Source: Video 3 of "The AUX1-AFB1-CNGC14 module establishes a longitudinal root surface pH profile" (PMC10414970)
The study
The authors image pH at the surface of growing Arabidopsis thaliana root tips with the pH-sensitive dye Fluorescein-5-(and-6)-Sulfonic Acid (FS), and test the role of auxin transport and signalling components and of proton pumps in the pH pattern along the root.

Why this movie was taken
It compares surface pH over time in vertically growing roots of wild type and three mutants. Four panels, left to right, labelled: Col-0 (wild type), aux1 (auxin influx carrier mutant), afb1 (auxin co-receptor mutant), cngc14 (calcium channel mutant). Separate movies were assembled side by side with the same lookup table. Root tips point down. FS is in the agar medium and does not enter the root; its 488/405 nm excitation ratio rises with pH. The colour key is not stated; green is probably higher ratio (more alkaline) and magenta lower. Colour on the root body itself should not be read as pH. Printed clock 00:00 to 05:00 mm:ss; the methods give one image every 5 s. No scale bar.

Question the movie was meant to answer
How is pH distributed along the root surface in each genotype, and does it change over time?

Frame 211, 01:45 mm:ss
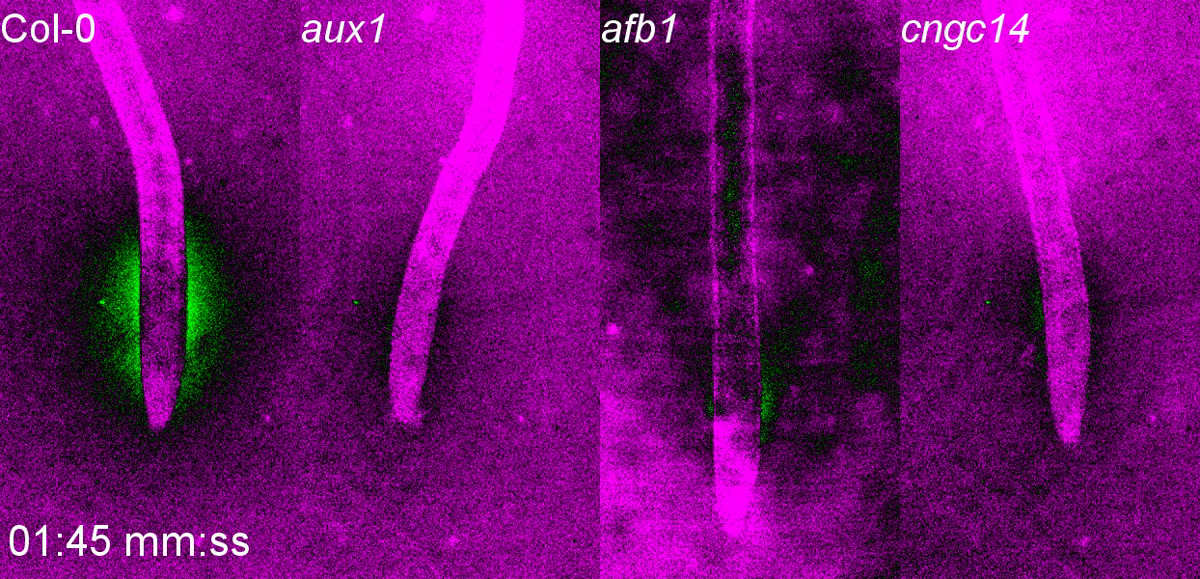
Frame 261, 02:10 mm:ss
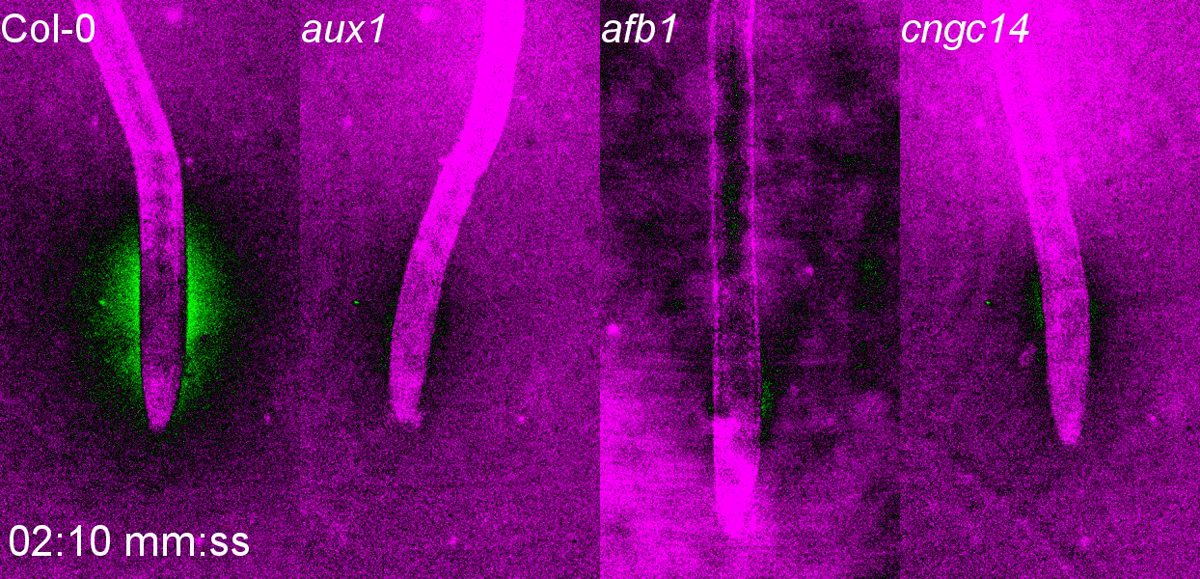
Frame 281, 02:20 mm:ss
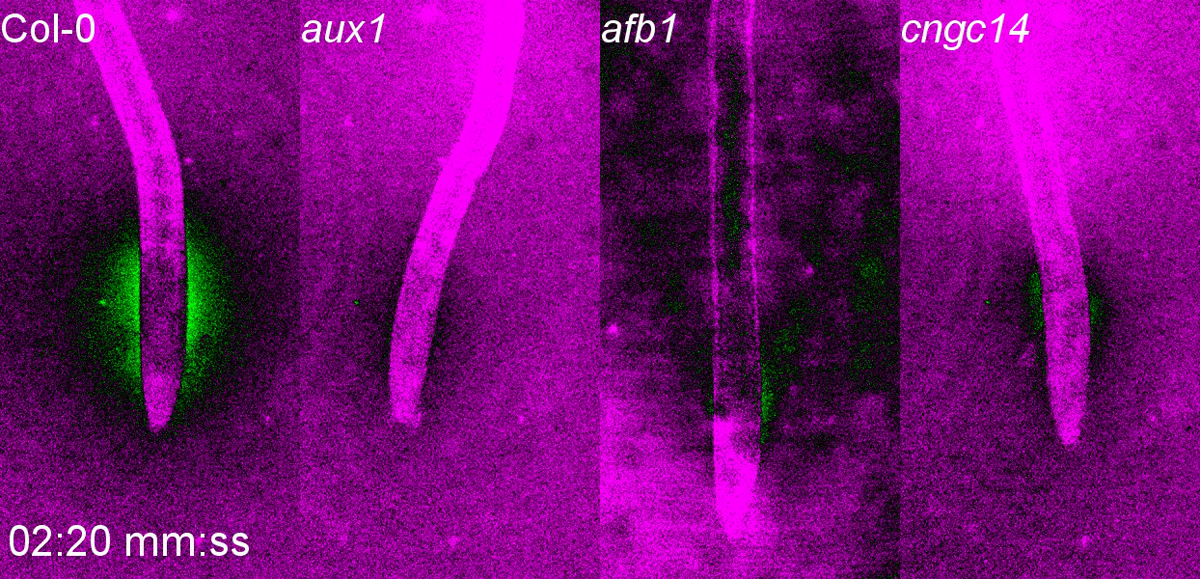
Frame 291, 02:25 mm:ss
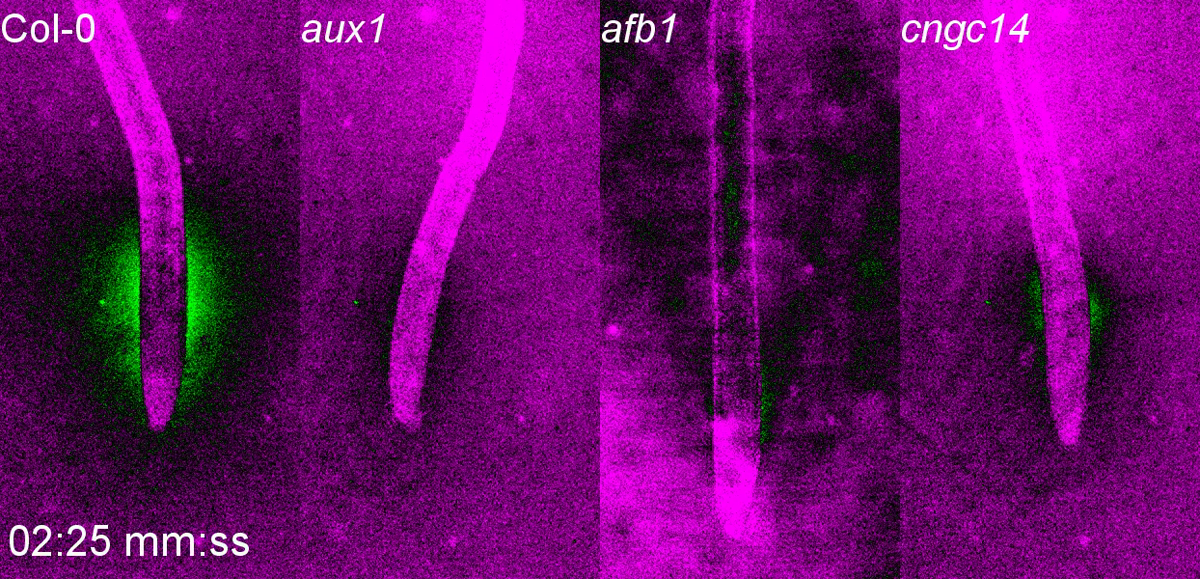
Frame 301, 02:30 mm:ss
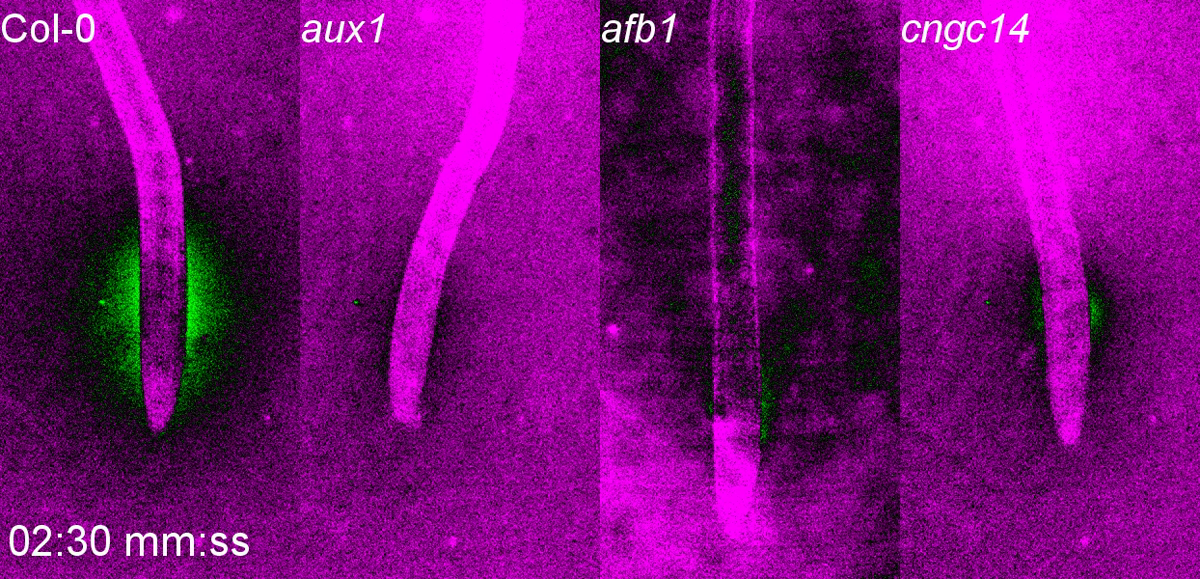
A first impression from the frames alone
Cngc14 surface alkalinity comes in transient bursts, first on one flank and then on the other. Seen: the thin FS rim strengthens on both flanks from about 01:50 and becomes a bright patch on one flank at 02:25-02:40. That patch fades by about 03:35, and the other flank brightens at 04:35-04:55. Earlier notes found that contrast with agar at the same level roughly doubled in the first burst and rose by about half in the second, without matching changes in distant agar. Inference: net proton flux in this root switches between low and higher states over tens of seconds to more than a minute, instead of being steadily low. Without CNGC14, another proton entry route (for example AUX1 symport) or intermittent H+-ATPase inhibition would have to act. The background predicts a weak domain, not an intermittent one. Only one root is shown, and wild-type roots elsewhere in the study also vary between flanks.

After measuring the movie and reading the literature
A calcium-channel mutant root still pulses alkaline
In the one filmed root lacking the calcium channel CNGC14, the weak alkaline zone at the root surface flares up locally for about a minute on both flanks and later on one, changing faster than in either of the two normal roots filmed; whether this holds for other mutant roots is untested.

Only one cngc14 root was filmed at a rate that could show this, for 5 minutes. No other movie can repeat it, so everything below concerns that root.

Root tips carry an alkaline band at the transition zone, weak in cngc14; the paper calls it absent or less prominent. In this root the band also comes and goes. After conversion of the colour scale to a signed value and subtraction of agar at the same level, the right flank rose from 55-61 units at 90-100 s to 143 at 155 s and was back near 80 by 220 s. The left rose from about 82 to 116 at 140 s, fell, and rose again to 130 at 295 s as the movie ended. Measurement error is about 0.2 units. Lamp flicker is shared by both sides and cancels. Root edges, texture and other pH zones stay steady, and the burst survives another choice of background. One correction: the first burst is on both flanks, slightly earlier and higher on the left, larger on the right; only the second is one-sided.

Alternation between flanks is known: Figure 5e and Video 2 show it in wild type over minutes. What stands out is speed. In a matched test, the largest 30-s change was 0.36 (left) and 0.63 (right) of the mean in cngc14, against 0.09-0.12 in Col-0 and 0.13-0.15 in aux1 in the same movie. None of 60 five-minute windows of the Col-0 root in Video 2, from three overlapping bands, exceeded 0.24. Against specialness, the left flank's 5-min range lies within wild-type windows, a few small wild-type peaks are as short, and there are only two Col-0 roots.

The best reading is that spontaneous surface pH fluctuation persists without CNGC14. That fits the paper's population data, where cngc14 still alkalinises with auxin and slowly after gravistimulation. Seen: the local ratio rises. Inferred: that they are pH and proton uptake. Untested: two flux states, AUX1 symport, pump inhibition, and whether genotype causes the speed. Root cap cell death is a lesser rival.

The nearest opened paper is the source itself, which plots the dynamics only in Col-0; Figure 5 supplement 1 adds no cngc14 data. Shih 2015 and Monshausen 2011 could not be opened, so priority is not established. The decisive test is 5-s imaging of many cngc14 and wild-type roots for 30-60 min with raw 405 and 488 channels and a calcium reporter.

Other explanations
1. Loss of CNGC14 itself makes alkalinisation fast and intermittent: about 0.15. For: both flanks (2 of 2) exceed all Col-0 and aux1 flanks in 30-s change. Against: 1 of 1 root only, 5 min; ordinary root-to-root variation cannot be excluded; 5-min range on the left flank is within wild type.
2. Local event unrelated to genotype (root cap cell death, contact with debris or agar, settling): about 0.12. For: foci are small, at different heights on the two flanks; a debris particle lies near the left flank; dying cap cells show a Ca2+ transient with intracellular acidification (PMC7615778). Against: repeated episodes, one nearly synchronous on both flanks; no jolt of the root edges; surface alkalinisation is not reported in the passages of that paper I read.
3. Optical artefact (flicker, focus, movement, LUT clipping): about 0.05. For: lamp flicker of 9-10 units is real. Against: it is shared by both sides and cancels; edges and texture constant.
4. Non-pH change of FS signal (medium thickness, other ions): about 0.03; the paper notes FS can respond to other ions. Not testable without raw channels.

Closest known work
Nearest opened: PMC10414970, the source. SAME: surface alkaline domain at the transition zone fluctuates and alternates between flanks, same dye. DIFFERS / left as new: it plots this only in Col-0 and more slowly; minute-scale pulses in a cngc14 root are visible in its Video 3 but I found no description of them.
PMC10468202 (opened by keyword): Insight on this paper; CNGC14 needed for the domain, no mutant dynamics in the passages returned.
PMC7615778 (opened by keyword): Ca2+ transient and acidification inside dying root cap cells; a rival source, not surface pH.
Not opened, not found in the open set: Monshausen et al. 2011 (Plant J) and Shih et al. 2015 (Curr Biol), cited by the source for dynamic surface alkalinisation and for delayed auxin-induced alkalinisation in cngc14. Whether Shih shows spontaneous fluctuation in unstimulated cngc14 is unchecked, so priority is not established.
PMC5862985 and PMC13384898: titles and abstract openings only; root-hair auxin influx with Ca2+, and a cell-wall pH sensor.

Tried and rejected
Lamp flicker: present but uncorrelated between panels and shared by both sides. Movement or focus: edges and texture stable. Background choice: burst survives with both-side reference and in the background-free L-R. Travelling wave: no clear monotonic sweep along the right flank, not claimed. Outward diffusion delay: peak at 155-160 s out to about 34 px, not timeable. afb1 panel as control: streaky background and different magnification, not interpretable. Video 1 cngc14: 23 images at 2 min, cannot resolve pulses. Against my reading: left-flank 5-min range lies inside wild type; aux1 right flank has one slow bump, 24% of mean, 101 s wide, at about the same clock time, in a separately recorded movie. Two-state switching: bimodality not tested. First trace script failed, rerun as a check.

